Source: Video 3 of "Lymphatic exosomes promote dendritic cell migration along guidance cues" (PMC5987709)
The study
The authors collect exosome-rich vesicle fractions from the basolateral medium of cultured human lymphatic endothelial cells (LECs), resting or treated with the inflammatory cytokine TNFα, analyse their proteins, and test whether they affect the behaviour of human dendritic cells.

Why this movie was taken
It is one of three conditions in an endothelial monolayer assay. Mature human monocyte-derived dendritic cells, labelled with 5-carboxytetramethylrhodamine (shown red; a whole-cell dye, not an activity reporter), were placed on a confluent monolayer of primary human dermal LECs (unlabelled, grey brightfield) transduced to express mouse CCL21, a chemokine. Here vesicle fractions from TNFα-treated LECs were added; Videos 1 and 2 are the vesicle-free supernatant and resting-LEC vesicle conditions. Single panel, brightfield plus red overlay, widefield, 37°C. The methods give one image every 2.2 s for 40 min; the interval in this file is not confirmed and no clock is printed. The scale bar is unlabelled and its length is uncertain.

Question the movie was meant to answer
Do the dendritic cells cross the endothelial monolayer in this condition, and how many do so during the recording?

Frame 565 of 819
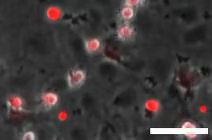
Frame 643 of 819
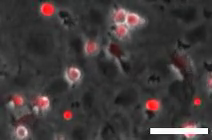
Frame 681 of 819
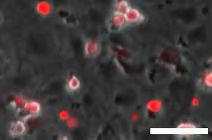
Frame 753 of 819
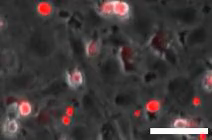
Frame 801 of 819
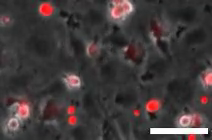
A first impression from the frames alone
Pale, sharp-edged bands accompany each flat cell, as if endothelium were lifted or displaced above it. Seen: each dark, rimless cell is at times flanked by a pale, well-defined band or crescent that moves or reshapes with it. At the far left this widens into a grey patch between the third flat cell and its former companion, and later becomes a long curved fold beside the third cell. Rimmed cells have symmetric halos instead. Inference: the bands could be endothelial margins bent upward or pulled back by a cell crawling beneath. If so, this top view contains its own evidence for a sub-endothelial position, which the notes never obtain, and the far-left patch may be a gap or raised flap that outlasts the passage. Ordinary phase halo from a thin cell edge, or the pale part of the dendritic cell itself, remains possible.

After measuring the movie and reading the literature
Pale edges beside flattened dendritic cells: probably halos
Pale bands do flank all three flattened dendritic cells and come and go with them, but similar pale edges surround two dendritic cells filmed with no endothelium, so the bands are most likely optical halos and cannot show that endothelium was lifted.

The test that would settle this, a z-stack or an endothelial label, does not exist for this movie. What follows is the appearance in three flat cells and indirect controls.

The authors recognise crossed dendritic cells by a spread shape and weaker red. The first reader asked whether pale bands beside such cells are endothelium lifted by a cell beneath. The bands are real. Around the central and right cells the ring is 36 and 31 grey levels above background, and beats the same ring placed on empty monolayer in 44 of 44 and 30 of 30 sampled frames. The left cell does so in only 16 of 30, partly because rounded neighbours had to be masked. Red in the bands is barely above that of the rest of the edge, and there are no repeated frames or jumps.

The bands leave no trace. At the same pixels, brightness goes from about +5 or less before, to +22 to +26 during, to +1 to +5 after the cell, in 3 of 3 cells (left: 34 pixels after). That speaks against a lasting gap, but fits either a halo or an elastic lift.

The best available control favours a halo. Videos 7 and 8 show dendritic cells in a 6-µm gap with no endothelium, displayed with greys inverted. Once un-inverted, 2 of 2 cells have pale edges, in 36 of 36 and 36 of 39 sampled frames. Bands in Video 2, where rounded cells have weak rims, are weaker too (one cell), though not weaker relative to those rims. Video 1 shows one bright crescent beside a static dark object with no flat cell.

Several results go against a simple halo. The confiner used different optics and finer pixels. Static debris in Video 3 gives only +19 to +20. Bands did not favour concave bays in Video 3. The stripe ahead of the central cell is an old, dye-free endothelial feature that brightens from about 61 to 79 and fades to 64, and the far-left patch is briefly a flat plateau at frames 633 to 649. Each was seen once; halo light on an existing ridge, or between two close cells, could produce them.

The nearest work opened shows neutrophils leaving under labelled endothelial flaps in 3D (PMC8437435). A dendritic-lymphatic version would be the only new part, and it is untested here. The paper's passages read and Figs. 4 and 5 do not discuss the bands. Verdict: real bands, most likely (about 70%) optical; they are not evidence that the cells lie below the endothelium, and do not exclude it.

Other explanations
(a) Endothelial margin lifted or pushed by a cell beneath: about 20% as the main cause. For: the dye-free stripe (1 of 3 cells) pre-dates the cell and brightens reversibly; the plateau (1 of 3) has sharp edges; bands exceed debris halos. Against: bands occur without endothelium in 2 of 2 cells; added halo light on an old ridge gives the same trace; Video 2's one spread cell has a band of only +15. Untested directly.
(b) Lasting gap or raised flap at far left: about 3% (a subset of a). Against: uniform only at about frames 633 to 649; 9% of the left cell's testable band pixels stayed bright (n = 34); later light in the box is confounded by rounded cells.
(c) Pale part of the dendritic cell itself: about 10%. Against: red in bands is only 1 to 1.5 units above the rest of the ring; not excluded for a thin, dim lamella. In Videos 7 and 8 there is no dye, so this cannot be separated there.
(d) Drift, repeated frames or chance background texture: excluded for central and right (74 of 74 frames above the shifted-ring null), not for the weaker left frames (16 of 30 above).

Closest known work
Nearest: PMC8437435 (passages opened): neutrophils exit underneath flap-like endothelial junctional protrusions, seen in 3D with labelled endothelial membrane. Same idea as the proposed lift; differs in leukocyte, endothelium and having direct evidence. What would be left as new is only the dendritic-lymphatic pairing, and it is not shown here.
PMC11294460 (passages opened): phase-contrast and VE-cadherin filming of dendritic cells crossing CCL21-expressing lymphatic endothelium, 84% at multicellular junctions. Same assay; no pale-band readout in passages read.
PMC5810271 (passages opened): T cells under endothelium have larger area and move more slowly; position established by adding interference reflection to DIC.
PMC3828594 (passages opened): nothing on bands in those passages.
PMC8167051 (search abstract only, not opened): neutrophils steer round endothelial focal adhesions.

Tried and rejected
Concave-bay halo rule: not supported in Video 3; present in Video 8 (0.55 v 0.23), essentially equal in Video 7 (0.54 v 0.52). Debris as an apical-surface marker: tracker failed, 2 sampled frames only; by eye it stays just ahead of the second crosser, undecided. Lasting far-left gap: not shown. Video 4: unsuitable. Not runnable: height, endothelial label, bare-plastic control on the same microscope.

